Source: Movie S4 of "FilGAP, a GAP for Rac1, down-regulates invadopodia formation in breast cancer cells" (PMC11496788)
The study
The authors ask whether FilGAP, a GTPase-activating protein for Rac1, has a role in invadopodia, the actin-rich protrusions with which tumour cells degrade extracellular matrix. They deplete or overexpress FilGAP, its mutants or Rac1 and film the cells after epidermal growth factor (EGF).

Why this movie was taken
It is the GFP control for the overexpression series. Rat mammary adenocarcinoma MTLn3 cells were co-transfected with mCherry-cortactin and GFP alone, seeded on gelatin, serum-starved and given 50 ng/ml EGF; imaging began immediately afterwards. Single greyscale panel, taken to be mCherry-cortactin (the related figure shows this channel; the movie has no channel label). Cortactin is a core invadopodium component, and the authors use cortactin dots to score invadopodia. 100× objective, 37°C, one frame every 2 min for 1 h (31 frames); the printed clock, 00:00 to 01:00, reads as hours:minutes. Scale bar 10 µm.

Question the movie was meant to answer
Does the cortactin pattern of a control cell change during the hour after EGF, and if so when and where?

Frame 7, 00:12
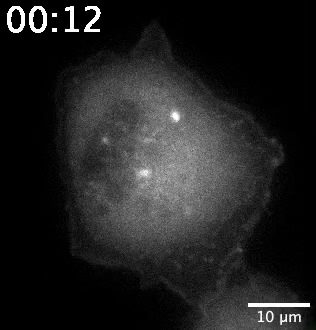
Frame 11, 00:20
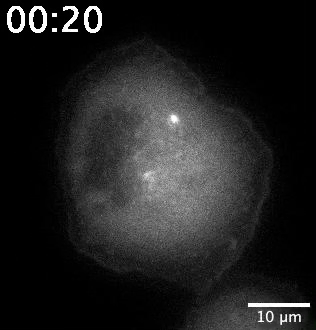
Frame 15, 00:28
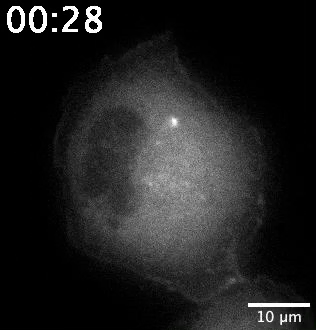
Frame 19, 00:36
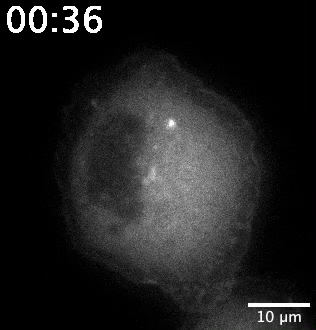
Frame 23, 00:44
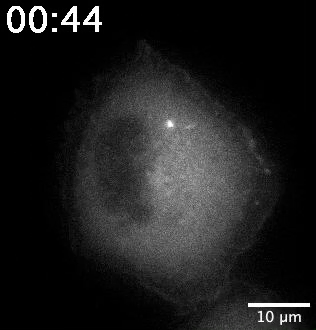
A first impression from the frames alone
A recurrent cortactin site travels with the probable nuclear border, and its gatherings become looser each time. Frames: cortactin gathers at this border at 8-24 min as a compact focus, at 36-40 min as an irregular cluster, and at 46-48 min as a mottled patch a few µm wide. Faint specks reappear there at 56-60 min. The site is not fixed: between 8 and 46 min it shifts roughly 3 µm toward the cell's middle, as the dark region's border does. Knowledge: Arp2/3-dependent actin can assemble at centrosomes, at Golgi membranes and on endosomes, which often sit beside the nucleus. Inference: a site that moves with the nucleus and changes from compact to mottled fits a juxtanuclear centrosome, Golgi or recycling-endosome region better than a matrix-anchored invadopodium. If so, cortactin-dot counts taken under the body may include non-invadopodial actin.

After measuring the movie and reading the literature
Cortactin gathers twice near one nucleus
In one control cell cortactin gathers twice, perhaps three times, beside the probable nucleus; the authors count the first as a new invadopodium, and neither its movement nor its shape shows that it is anything else.

The tests that would decide this finding, namely height, TKS5, gelatin degradation and an organelle marker at the site, cannot be run on a one-channel film. Of the tests that could be run, several went against it.

What is seen, in one cell: after EGF a compact cortactin focus appears at 8 min beside the dark, probably nuclear, region and lasts until about 22 min. Cortactin gathers in the same band again at 36-40 min. Both stand out from the cytoplasm. A third gathering at 46-48 min is a faint excess in that band, but its local peak is matched by 2 of 11 and 5 of 14 other maxima. The late specks are weaker: one at 58 min passes a simple test but not a noise-scaled one. So there are two firm events and a doubtful third.

The claimed loosening does not hold across all three. Once the dark border is kept out of the background, areas are 1.3-2.3, 2.3-2.8 and 0.9-1.7 µm2; only the first step, a modest broadening, remains. Travel with the border is also partial. During the first event the focus moved 2.1 µm while the border moved about 0.5 µm; co-movement appears only at 36-54 min. Nor is movement distinctive: the two other early dots also drift toward the cell middle, one faster (0.185 µm/min net) and one slower (0.05) than the site (0.15).

The source figure marks this same first focus with its 8-min arrowhead as a newly emerging spot, which the Methods count as a newly formed invadopodium. The figure stops at 10 min. A z-stack of a fixed MTLn3 cell shows cortactin/FilGAP dots on the ventral surface along the nuclear edge, so the authors' reading of the first event is reasonable, and I favour it (50%). Invadopodia pressed against nuclei are known. A juxtanuclear membrane zone (35%) remains possible, especially for the later signal, since cortactin puncta occur on MT1-MMP endosomes in breast cancer cells. Organelle identity and any miscounting are untested.

By eye, none of five other movies opened repeats the pattern; three show cortactin gatherings of other kinds near the dark region or cell middle. The finding is worth a marker experiment at most; it does not show that the paper's invadopodium counts are wrong.

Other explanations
(1) A juxtanuclear centrosome, Golgi or endosome zone recruiting cortactin: about 35%. FOR: two, perhaps three gatherings in one band at y 170-185; excess there above other rows at 36-54 min; co-movement with the border after 36 min; cortactin puncta on MT1-MMP endosomes are known. AGAINST: event 1 left the border; drift and compactness do not differ from scored dots; no organelle marker. A mixed case (event 1 ventral, later ones on membranes) is possible. (2) Unrelated foci and ordinary texture in the thick cytoplasm sharing one region by chance: about 15%. FOR: event 3 as a focus is within the range of other maxima. AGAINST: event 2 is not, except that 1 of 7 maxima equals it in frame 19. Focus loss or bleaching cannot make events 1 and 2, since the stable dot stays compact (it is display-saturated, a limited control), but dimming may blur size comparisons.

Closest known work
Nearest, PMC4377574 (opened): invadopodia lie under and indent the nucleus in melanoma and MDA-231 cells, and occasional nuclear translocation away destabilises them. Same: invadopodia at the nucleus. Different: no EGF-evoked repeats at one site in the passages read. PMC4847008 (opened): endosomal cortactin puncta on MT1-MMP/Rab7 endosomes, a pool separate from invadopodia; same protein in breast cancer cells, but with markers and not this time course. PMC6015082 (opened): MT1-MMP endosomes around a nucleus-linked centrosome; no cortactin at that cluster in the passages read. PMC4802043 (not opened): Arp2/3 actin at lymphocyte centrosomes. Left as new: only that cortactin gathered at least twice in one juxtanuclear band of one cell.

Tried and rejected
Size with a ring background was rejected because the dark region biased it, and replaced by an edge-free measure. My earlier claim that the site outpaces its neighbours rested on median step speed, which includes position noise; net speed reverses it for the left dot. Gradient border tracking was too noisy. A texture maximum beside an edge could be a halo, so rows were straightened and their common profile removed. A stage shift was rejected: over 8-22 min the stable dot moved -0.6 µm in x and the site +2.1 µm. The bright body at 26 min (x190, y144) is away from the site. Not run: the same detector on the other movies. Cannot be run here: height, TKS5, organelle markers.

